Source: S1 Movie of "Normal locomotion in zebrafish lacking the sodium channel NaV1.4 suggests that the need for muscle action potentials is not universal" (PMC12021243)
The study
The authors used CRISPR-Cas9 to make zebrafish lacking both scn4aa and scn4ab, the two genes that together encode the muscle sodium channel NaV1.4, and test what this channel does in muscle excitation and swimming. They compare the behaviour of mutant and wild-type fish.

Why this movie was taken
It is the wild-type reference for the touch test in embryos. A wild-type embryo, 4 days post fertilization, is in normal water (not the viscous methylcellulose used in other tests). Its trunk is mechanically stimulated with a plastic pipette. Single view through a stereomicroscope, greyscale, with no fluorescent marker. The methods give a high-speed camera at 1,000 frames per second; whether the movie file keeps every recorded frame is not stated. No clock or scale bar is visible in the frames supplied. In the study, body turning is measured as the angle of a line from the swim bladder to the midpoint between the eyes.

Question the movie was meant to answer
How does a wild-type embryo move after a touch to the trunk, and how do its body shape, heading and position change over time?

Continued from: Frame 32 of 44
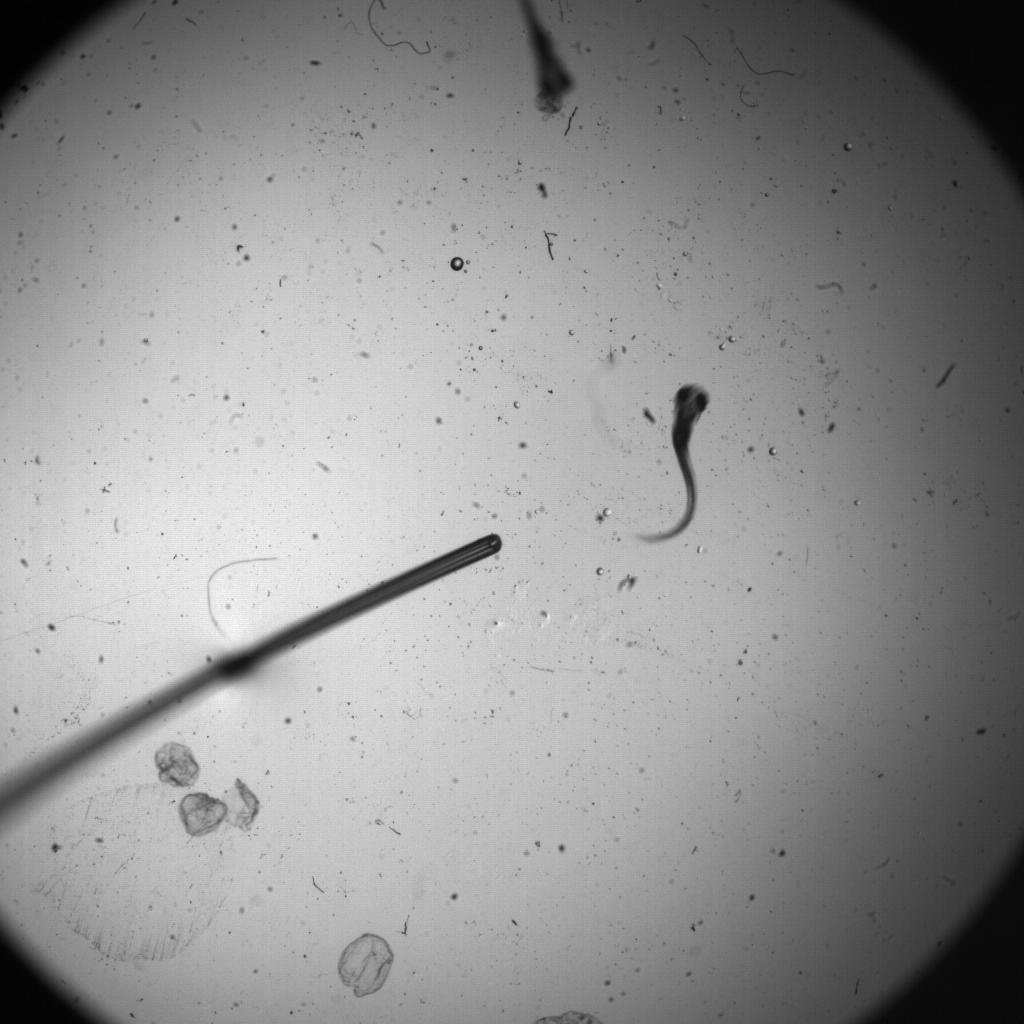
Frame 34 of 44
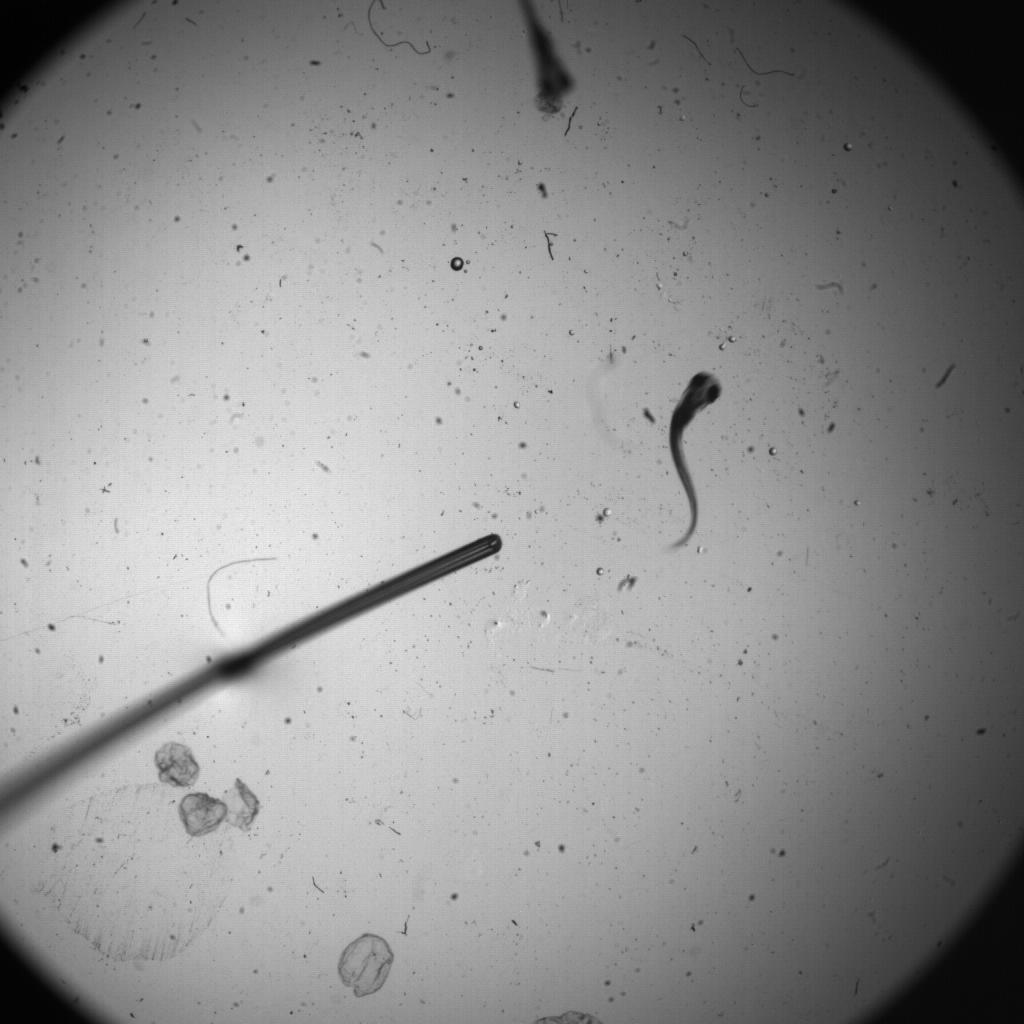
The embryo is carrying its fifth half-stroke tailward: muscle opposite the touch now bends the anterior trunk more strongly, and the touched-side bend is being pushed off the tail. The head turns a steady 10° or so per frame away from the touched flank, to roughly 45° from its starting direction, while the trunk just behind the swim bladder bows toward the touched side, the usual recoil. This deepening bend supports active shortening of anterior myotomes over elastic recoil.

The tail's C opens and shrinks to a hook in its last part, whose blurred tip sweeps away from the pipette and probably still accelerates water. The head advances by roughly a tenth of body length in two frames.

Turning stays at about half the speed of the third half-stroke, so the weakening seen at frame 32 is lasting. Motor drive may be easing in strength as well as rhythm, perhaps with fewer fast fibres recruited, though the movie cannot exclude reduced force per fibre.

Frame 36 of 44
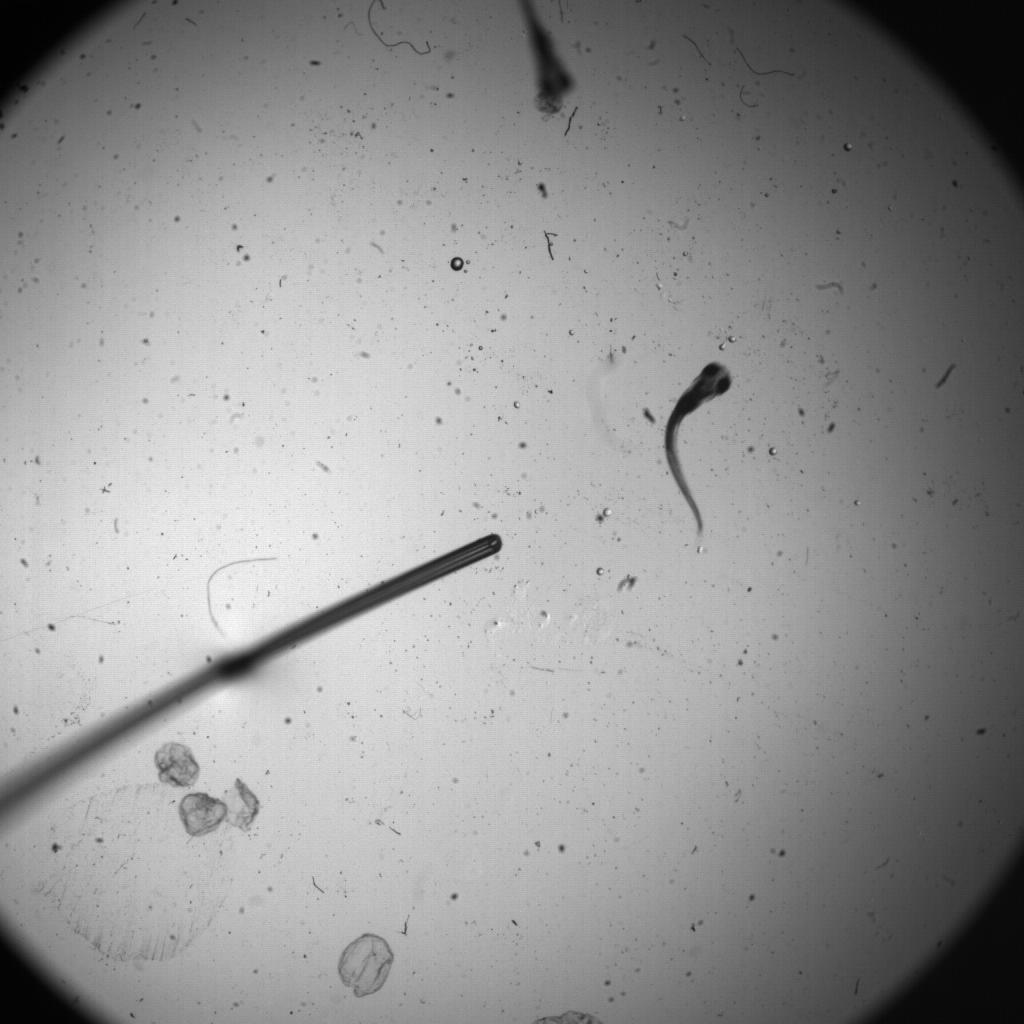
The embryo has carried its fifth half-stroke almost to the tail tip: muscle opposite the touch now dominates most of the body, and the touched-side bend is nearly gone. The S of frame 34 becomes a C open away from the touched side, deepest behind the swim bladder, as the tail hook unrolls and the tip sweeps the same way as the head. Only a slight reverse curve remains at the faint tip.

The head turns only about another 10° over two frames, most of it in the first, to roughly 55° from its starting direction. It advances by somewhat under a tenth of body length, while the mid-trunk recoils slightly toward the touched side.

This stage resembles frame 20, but comes some 16 frames later instead of a 12-frame cycle, with a smaller head turn and a shallower C. That supports slower, weaker motor drive, perhaps with fewer fast fibres recruited, although the tailward wave remains orderly. Movement alone cannot separate reduced drive from reduced force per fibre.

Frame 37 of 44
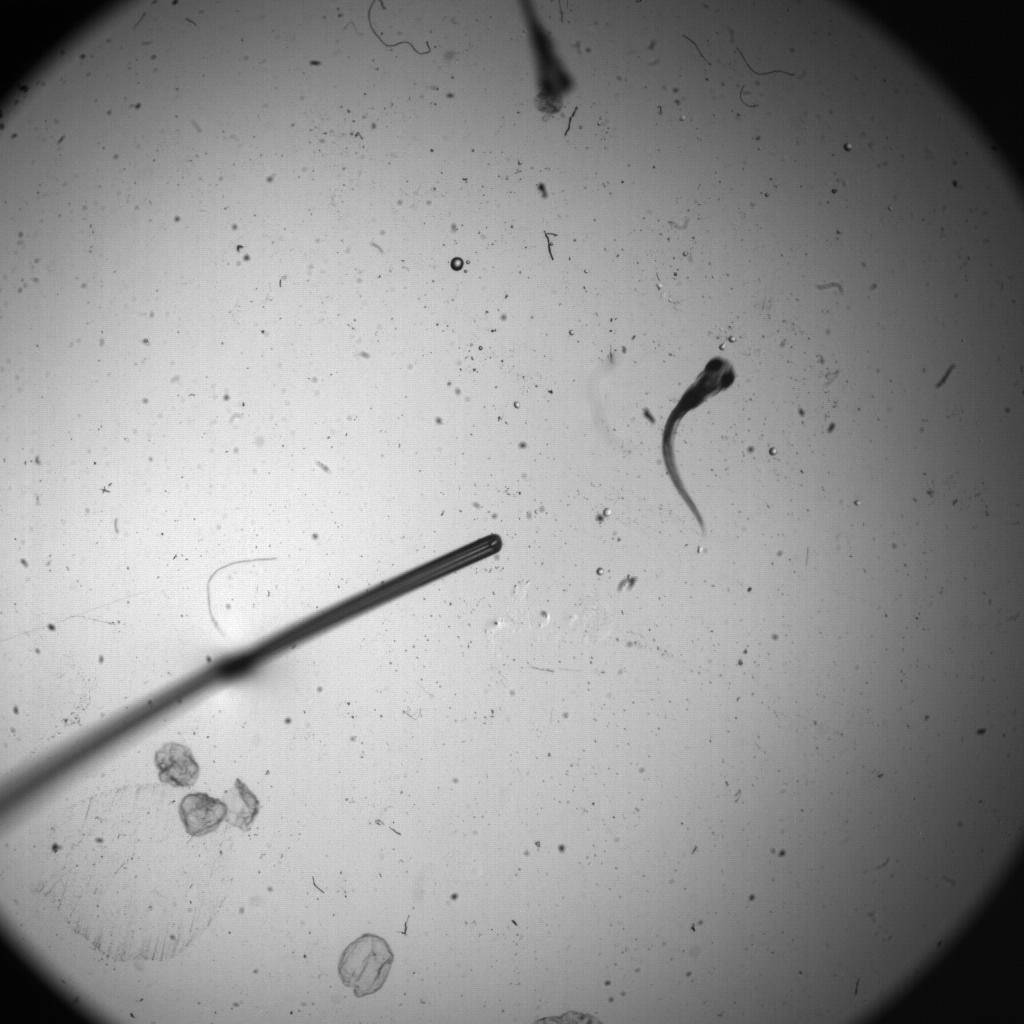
The embryo is probably ending its fifth half-stroke: the contraction opposite the touch is moving into the posterior body while the front stops turning. The head changes direction by no more than a few degrees, staying near 55° from its starting direction, and looks sharp. The trunk behind the swim bladder is slightly straighter, so the bend is now deepest a little farther back. The reverse curve at the tail tip shrinks to a trace, so the touched-side bend has almost left the body.

Anterior fibres opposite the touch are probably relaxing, though this near-stop does not yet show touched-side muscle taking over. If the head reverses next, this half-cycle will have lasted about eight frames, with a peak some 45° short of the third half-stroke's, in line with easing motor drive. The head still advances by about 3% of body length, through continuing tail thrust, momentum or both.

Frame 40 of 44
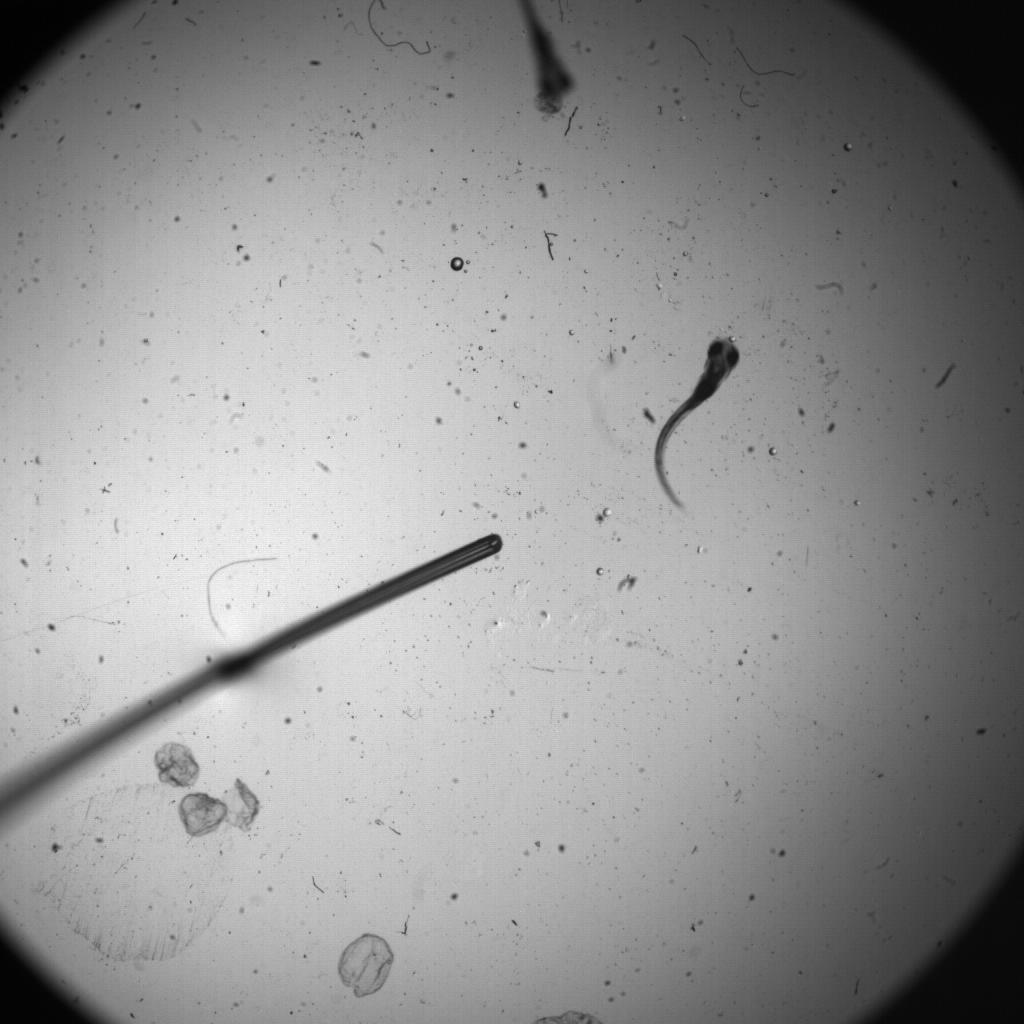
The embryo is probably starting a sixth half-stroke: touched-side anterior myotomes begin to take over while the contraction opposite the touch moves into the tail. The head turns back toward the touched side, by about 5° per frame at first and nearly 10° by frame 40, to roughly 35° from its starting direction. The front of the trunk straightens and by frame 40 curves slightly the other way, while the tail keeps its C and the last trace of reverse curve leaves the tip. This shallow S resembles frame 24, but elastic recoil or the tail's reaction could still explain much of it.

The head's reversal confirms a turning point near frames 36–37 and a half-cycle of about eight frames. The head advances by roughly a tenth of body length in three frames, and the body moves at less than half its speed around frame 24. Both fit easing spinal drive, probably with fewer fast fibres recruited, though reduced force per fibre cannot be excluded. The rhythm slows, but the head-to-tail order persists.

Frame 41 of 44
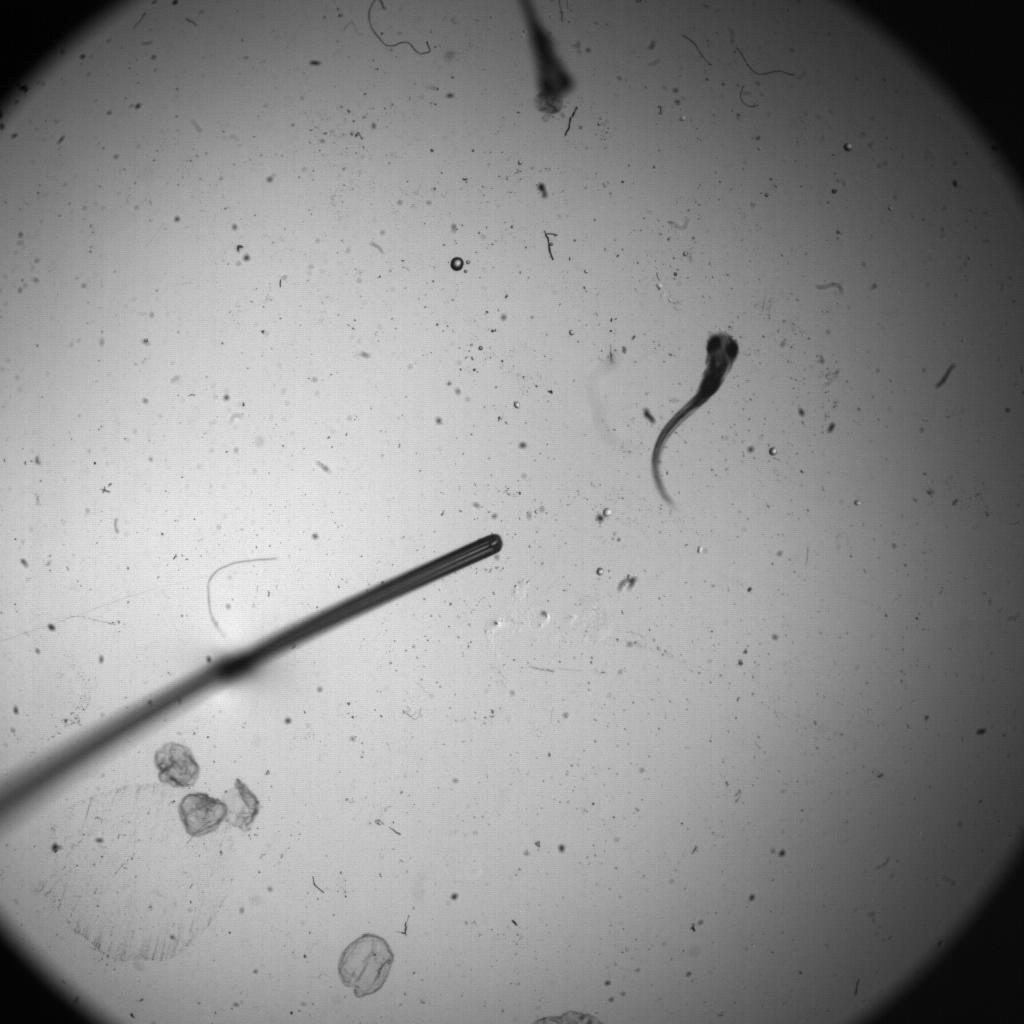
The embryo is now clearly into its sixth half-stroke: anterior touched-side muscle is probably shortening while the bend opposite the touch moves out through the tail. The head turns nearly 10° further toward the touched side, about as fast as in the frame before, to roughly 25° from its starting direction, and its snout blurs slightly. The trunk behind the swim bladder curves further past straight, and the swim bladder region shifts a little the opposite way, the usual recoil. This stronger S favours active contraction over the elastic recoil left open at frame 40, though the tail's reaction may add to the turn.

The tail's C is deepest farther back and opens as its blurred tip swings toward the touched side, probably still pushing water. The head advances by only a few percent of body length and turns more slowly than in the early strokes, so easing spinal drive remains likely, while alternation and head-to-tail order persist.

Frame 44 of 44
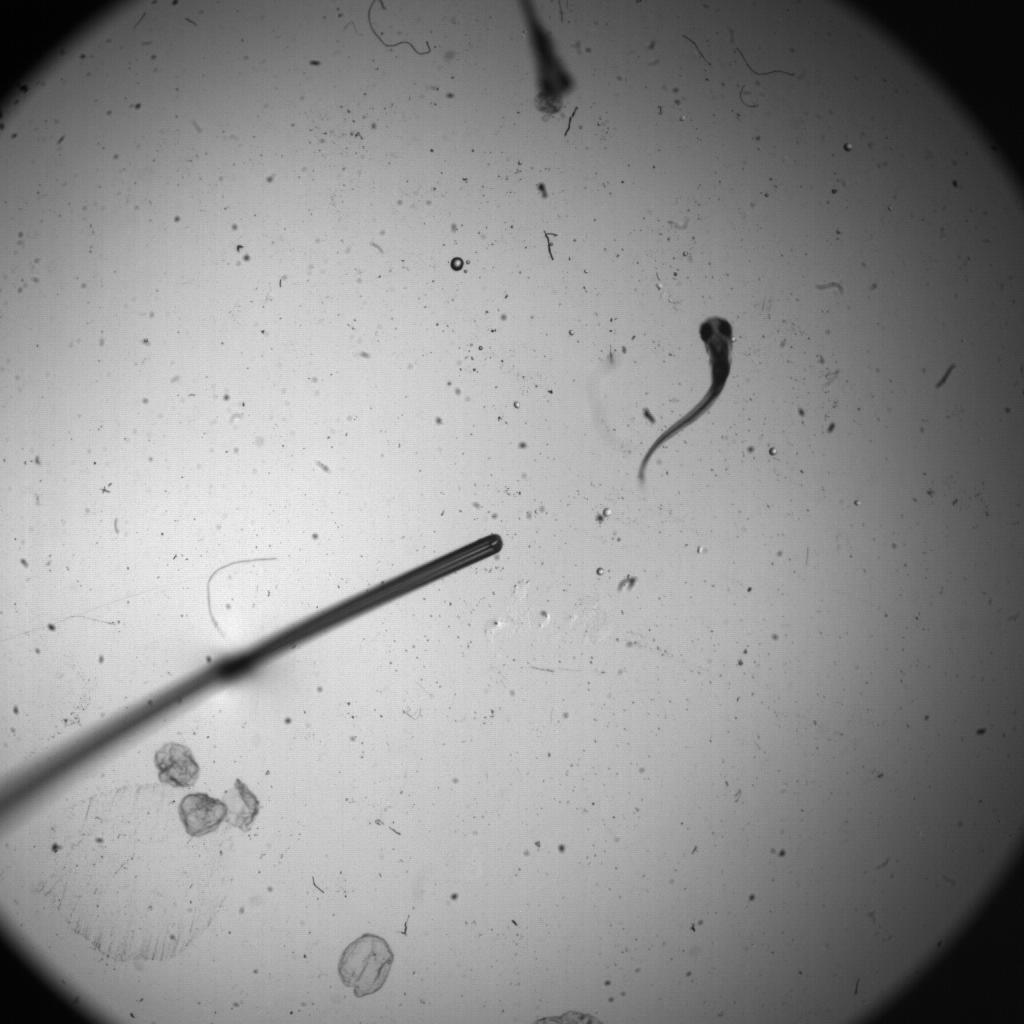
The embryo is carrying its sixth half-stroke tailward: touched-side muscle now bends the anterior trunk more strongly, while the opposite bend is being pushed off the tail. The head turns steadily at about 9° per frame, until it points within a few degrees of its starting direction. The bend behind the swim bladder deepens past straight, favouring active contraction, while the tail's C shrinks to a small hook whose blurred tip sweeps toward the touched side. The head advances by slightly under a tenth of body length.

Some seven to eight frames after its last turning point the body is still an S, whereas the fourth half-stroke was by then a deep C. Spinal drive is probably still easing, although reduced fibre force remains possible.

The recording ends mid-stroke, so the bout's end is unseen. This wild-type embryo has moved more than a body length from the pipette, on a course roughly 50–55° off its original heading although its head again points nearly the original way, and its fast fibres have probably sustained the alternation throughout.

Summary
Axial myotomes on the two sides of the embryo contract alternately, and each bend travels tailward to push water back. From other work, touch neurons recruit spinal and reticulospinal circuits. NaV1.4 is the expected source of muscle action potentials, but zebrafish fast fibres have many endplates, and adults lacking both NaV1.4 genes still escape normally (PMC12604801). None of these mechanisms is visible here.

The embryo is straight in frames 1–2. A possible response appears in frame 3 and is clear by frame 5: muscle opposite the touch bends the body into a C, turning the head about 110° by frame 9. Touched-side muscle then probably takes over, making an S (frame 11), accelerating the body from frame 12 and bringing the head to about 20° by frames 15–16. Further reversals fall near frames 21, 28–29 and 36–37, and the sixth half-stroke is unfinished at frame 44. Half-cycles lengthen from about six frames to about eight. The head swings about 110°, 90°, 80°, 105° and then only 60°. If all frames were kept, frame numbers are roughly milliseconds, and the early beat is about 80 Hz.

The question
The movie answers the descriptive question clearly for this one embryo. It bends away from the touch into a C (frames 3–9), counterbends (frames 9–15), then swims with alternating bends (frames 15–44). Its head swings to about 110°, back to about 20°, out to about 100°, to a few degrees past its starting direction, to about 55°, and ends near its starting direction. The swim bladder region moves roughly 1.3–1.4 body lengths, about 50–55° off the starting heading. Body speed peaks near 6% of body length per frame around frames 12–20 and falls to 2–3% by the end. Real-time speeds are only partly answered because retained frame rate and scale are uncertain. The moment of touch and end of swimming are not shown. This movie alone does not test NaV1.4; in the companion movie one knockout embryo also makes a C-bend of about 120° by frames 9–10 and then alternates every five to eight frames, so nothing here should be read as requiring the channel.

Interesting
1. The counterstroke reverses most of the first head turn, leaving a course only about 50–55° off. Counterbend size may therefore help set escape direction. The geometry is fairly sure; control is a guess. Track many trials with varied touch sites, then ablate Mauthner cells or commissural interneurons.

2. The fourth half-stroke is longer but still wide and fast, with the head turning over 20° per frame; the fifth turns at about half that speed. The drop in turning speed is therefore abrupt, not a steady fade, while travel slows gradually. A step down in motor recruitment is probable, but reduced fibre force is possible. The drop is fairly sure, from one fish. Record motor nerves in paralysed larvae, and stimulate muscle directly at matching rates.

3. The tail tip keeps a reverse curve while the first C forms (frames 5–8). Drag on a passive tail, or later posterior activation, could cause it. The lag is sure; its cause is not. Combine fast muscle calcium or voltage imaging with changed water viscosity, and compare the curves with a hydrodynamic model.

